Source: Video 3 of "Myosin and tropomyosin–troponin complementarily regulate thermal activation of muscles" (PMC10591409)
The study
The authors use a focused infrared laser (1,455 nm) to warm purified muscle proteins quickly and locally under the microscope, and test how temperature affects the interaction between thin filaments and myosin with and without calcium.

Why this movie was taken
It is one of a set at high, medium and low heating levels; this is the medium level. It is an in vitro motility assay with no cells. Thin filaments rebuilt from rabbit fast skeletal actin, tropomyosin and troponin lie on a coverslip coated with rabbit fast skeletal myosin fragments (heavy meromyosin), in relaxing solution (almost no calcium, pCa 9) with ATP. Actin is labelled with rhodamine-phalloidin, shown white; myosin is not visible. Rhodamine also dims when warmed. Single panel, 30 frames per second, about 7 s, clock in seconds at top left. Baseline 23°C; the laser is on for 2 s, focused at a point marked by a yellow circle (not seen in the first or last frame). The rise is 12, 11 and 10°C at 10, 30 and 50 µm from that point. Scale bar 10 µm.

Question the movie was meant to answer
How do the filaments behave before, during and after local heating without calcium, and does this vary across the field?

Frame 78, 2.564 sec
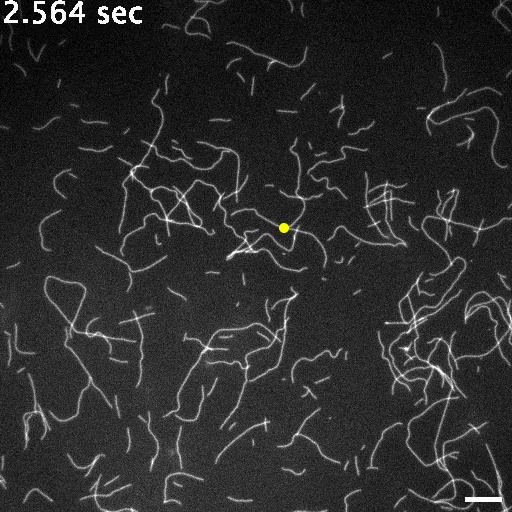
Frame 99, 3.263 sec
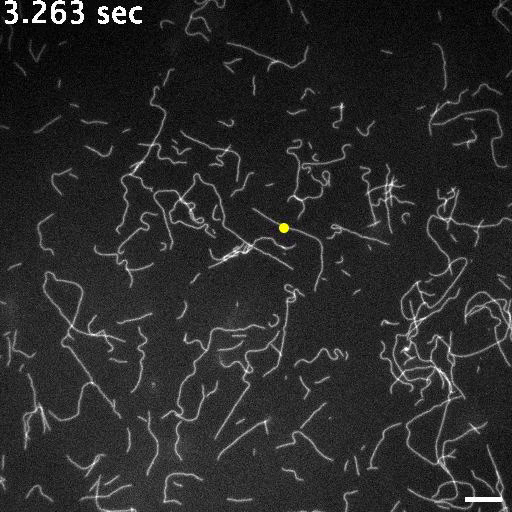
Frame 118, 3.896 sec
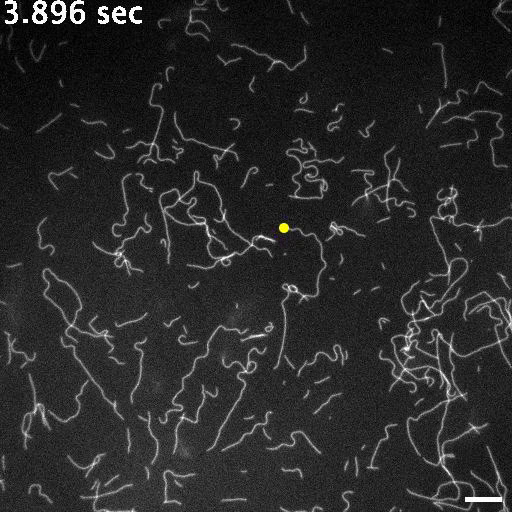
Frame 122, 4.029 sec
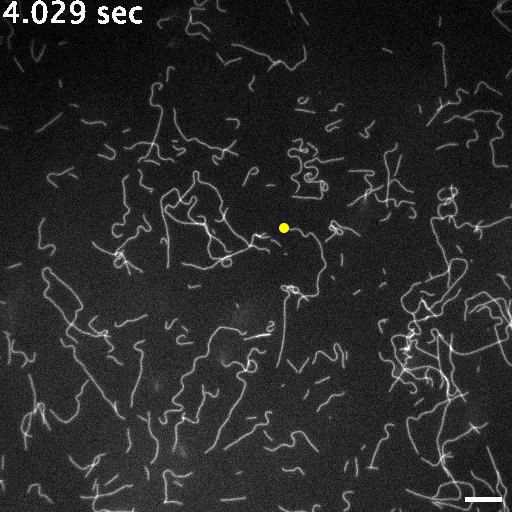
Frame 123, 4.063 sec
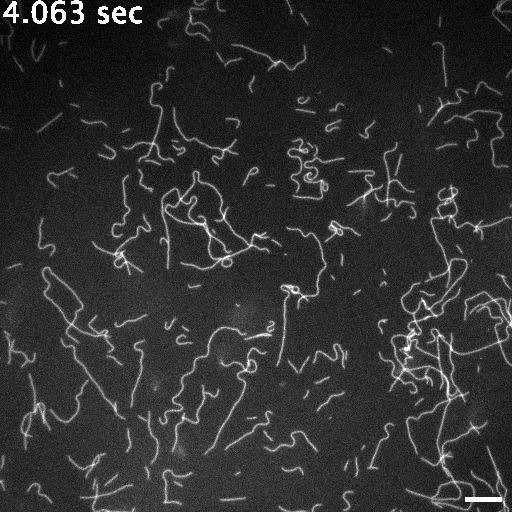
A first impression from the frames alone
Distance changes how many filaments move more than how fast the movers go, suggesting switch-like activation. Frames and notes: 30-40% of filament length leaves its path within 45 µm, about 13% at 45-60 µm, yet one short filament 61 µm out runs at nearly 10 µm/s, like movers near the focus. The stated temperature rise falls only from 12 to 10°C over the first 50 µm. Inference: whole filaments or long stretches may switch on cooperatively, with temperature setting the probability rather than the speed. Uneven head density or sticking could mimic this.

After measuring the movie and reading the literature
Warmer filaments move more often and faster
When calcium-free muscle filaments are warmed by a laser, those farther from the hot spot tend to move less often, but the ones that do move are also slower, so this movie does not show a pure on/off switch, and the paper already plots both trends against temperature.

Without calcium, tropomyosin and troponin keep thin filaments from sliding on myosin; warming releases that block. The first reader saw that many filaments leave their path near the laser focus and few beyond 45 µm, yet one distant filament is fast, and proposed a switch: temperature sets whether a filament moves, not how fast.

The decisive controls (bare actin, uniform stepwise heating) are not among the movies, and dimming proved too noisy as a per-filament thermometer. Cause is therefore inferred.

The spatial drop is real: late in heating, path leaving is 0.30-0.34 within 45 µm and 0.09-0.15 beyond, against 0.00-0.02 before the laser. The distant runner is real too, at 9.6 µm/s.

Constant mover speed is not. Among 28 movers of 48 isolated filaments, mean speed falls from about 5 µm/s near the focus to 1.7 beyond 70 µm (rho -0.53, p=0.003), also without the two fastest. The runner is the exception: the 5 other movers at 55-70 µm go at 1.2-1.7 µm/s. V3 alone cannot say which falls more: far/near ratios are 0.73 for moving fraction and 0.77 for mean speed with wide intervals, two-group tests are not significant, and stricter movement thresholds push the fraction ratio lower (0.50 vs 0.80).

At high heat (V2) the pattern is the reverse of the claim: 14/16 near and 27/32 far filaments move, but speed falls from 11.3 to 4.1 µm/s. Cardiac filaments (V6) also slow outward (rho -0.69), although their moving fraction falls too (9/9 to 10/13). At low heat (V4) 2 of 51 move. With calcium (V5) path leaving does not drop outward beyond 15 µm, on few tracks.

Vacated path is not a moving fraction: slow or long filaments vacate little of it. This probably produced the contrast (inference, supported by V2).

The paper already plots moving fraction (Fig. S3A, Table S7) and speed (Fig. 2B, Table S1) against temperature. From 31 to 35°C the fraction rises about 7-fold and speed 3.4-fold, so the fraction is steeper near threshold; above that it saturates while speed climbs to 21.5 µm/s at 40°C. The weak claim thus agrees with published data; the pure switch does not. Calcium activation shows a similar pair of curves (PMC4303648).

What remains is one short filament, still at 23°C and so probably not bare actin, that jumped to full speed in about 0.3 s. One event cannot establish switching.

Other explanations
1. Whole-filament switch, temperature sets only probability (about 5%). For: one filament of 28 movers goes from about 1.5 to 9.8 µm/s in about 0.3 s; fraction steeper than speed near threshold in the tables. Against: mover speed falls with distance in 3 of 3 movies; published mover speed runs from 2.1 to 21.5 µm/s over 31-40°C.
2. Uneven head density or sticking as main cause (about 6%). For: strong scatter at matched distance; authors mention uneven density and average areas; in V5 2 of 4 tracked filaments at 55-70 µm did not count as moving. Against: the gradient is centred on the focus in three fields; V5 path leaving is 0.56-0.64 beyond 15 µm (0.83 inside), and over the whole heating slightly rises outward. V5 is saturated and yielded 14 tracks, so a weak control.
3. Tracking loss (about 4%). For: many tracks lost. Against: loss is heavier near the focus; if fast filaments are lost this hides rather than creates the speed gradient (inference).
4. The outlier is bare actin: it does not move at 23°C, where bare F-actin slides at 4.3 µm/s, so unlikely. A filament poor in regulatory protein, a good patch of heads or release from drag are untested.

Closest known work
Nearest: PMC10591409 (source, opened): separate curves for moving fraction and speed, both rising with temperature, from the same experiment. Differs only in not comparing them by distance within one field.
PMC4303648 (opened): calcium instead of heat; percentage of motile filaments (pCa50 6.6) and speed (pCa50 6.15) both rise with calcium. It cites Fraser & Marston 1995, titled 'The thin filament is switched as a single cooperative unit': the claimed reading, for calcium; seen only as a citation.
PMC7179743 (opened in part): review of thermal activation at pCa 9; sliding velocities, no moving fractions in the passages seen.
PMC1225158 (Homsher 1996): tried, not in the open collection. PMC11570844 (opened in part): reference-list hits only.
Left as new: only one filament's abrupt jump.

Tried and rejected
Per-pixel rhodamine dimming as thermometer: it follows distance (0.68 at the centre to 0.80 at 80-90 µm, rho 0.24) but its spread (IQR 0.11-0.33) is as large as the trend. Run/pause split: share of time above 1.2 µm/s falls outward (0.8-1.0 within 55 µm, 0.58 and 0.44 beyond), not separable from slower sliding at these speeds. A first segmentation failed on the letterboxed movies and was fixed before use. Bare actin control: no such movie; calcium-activated V5 used instead.

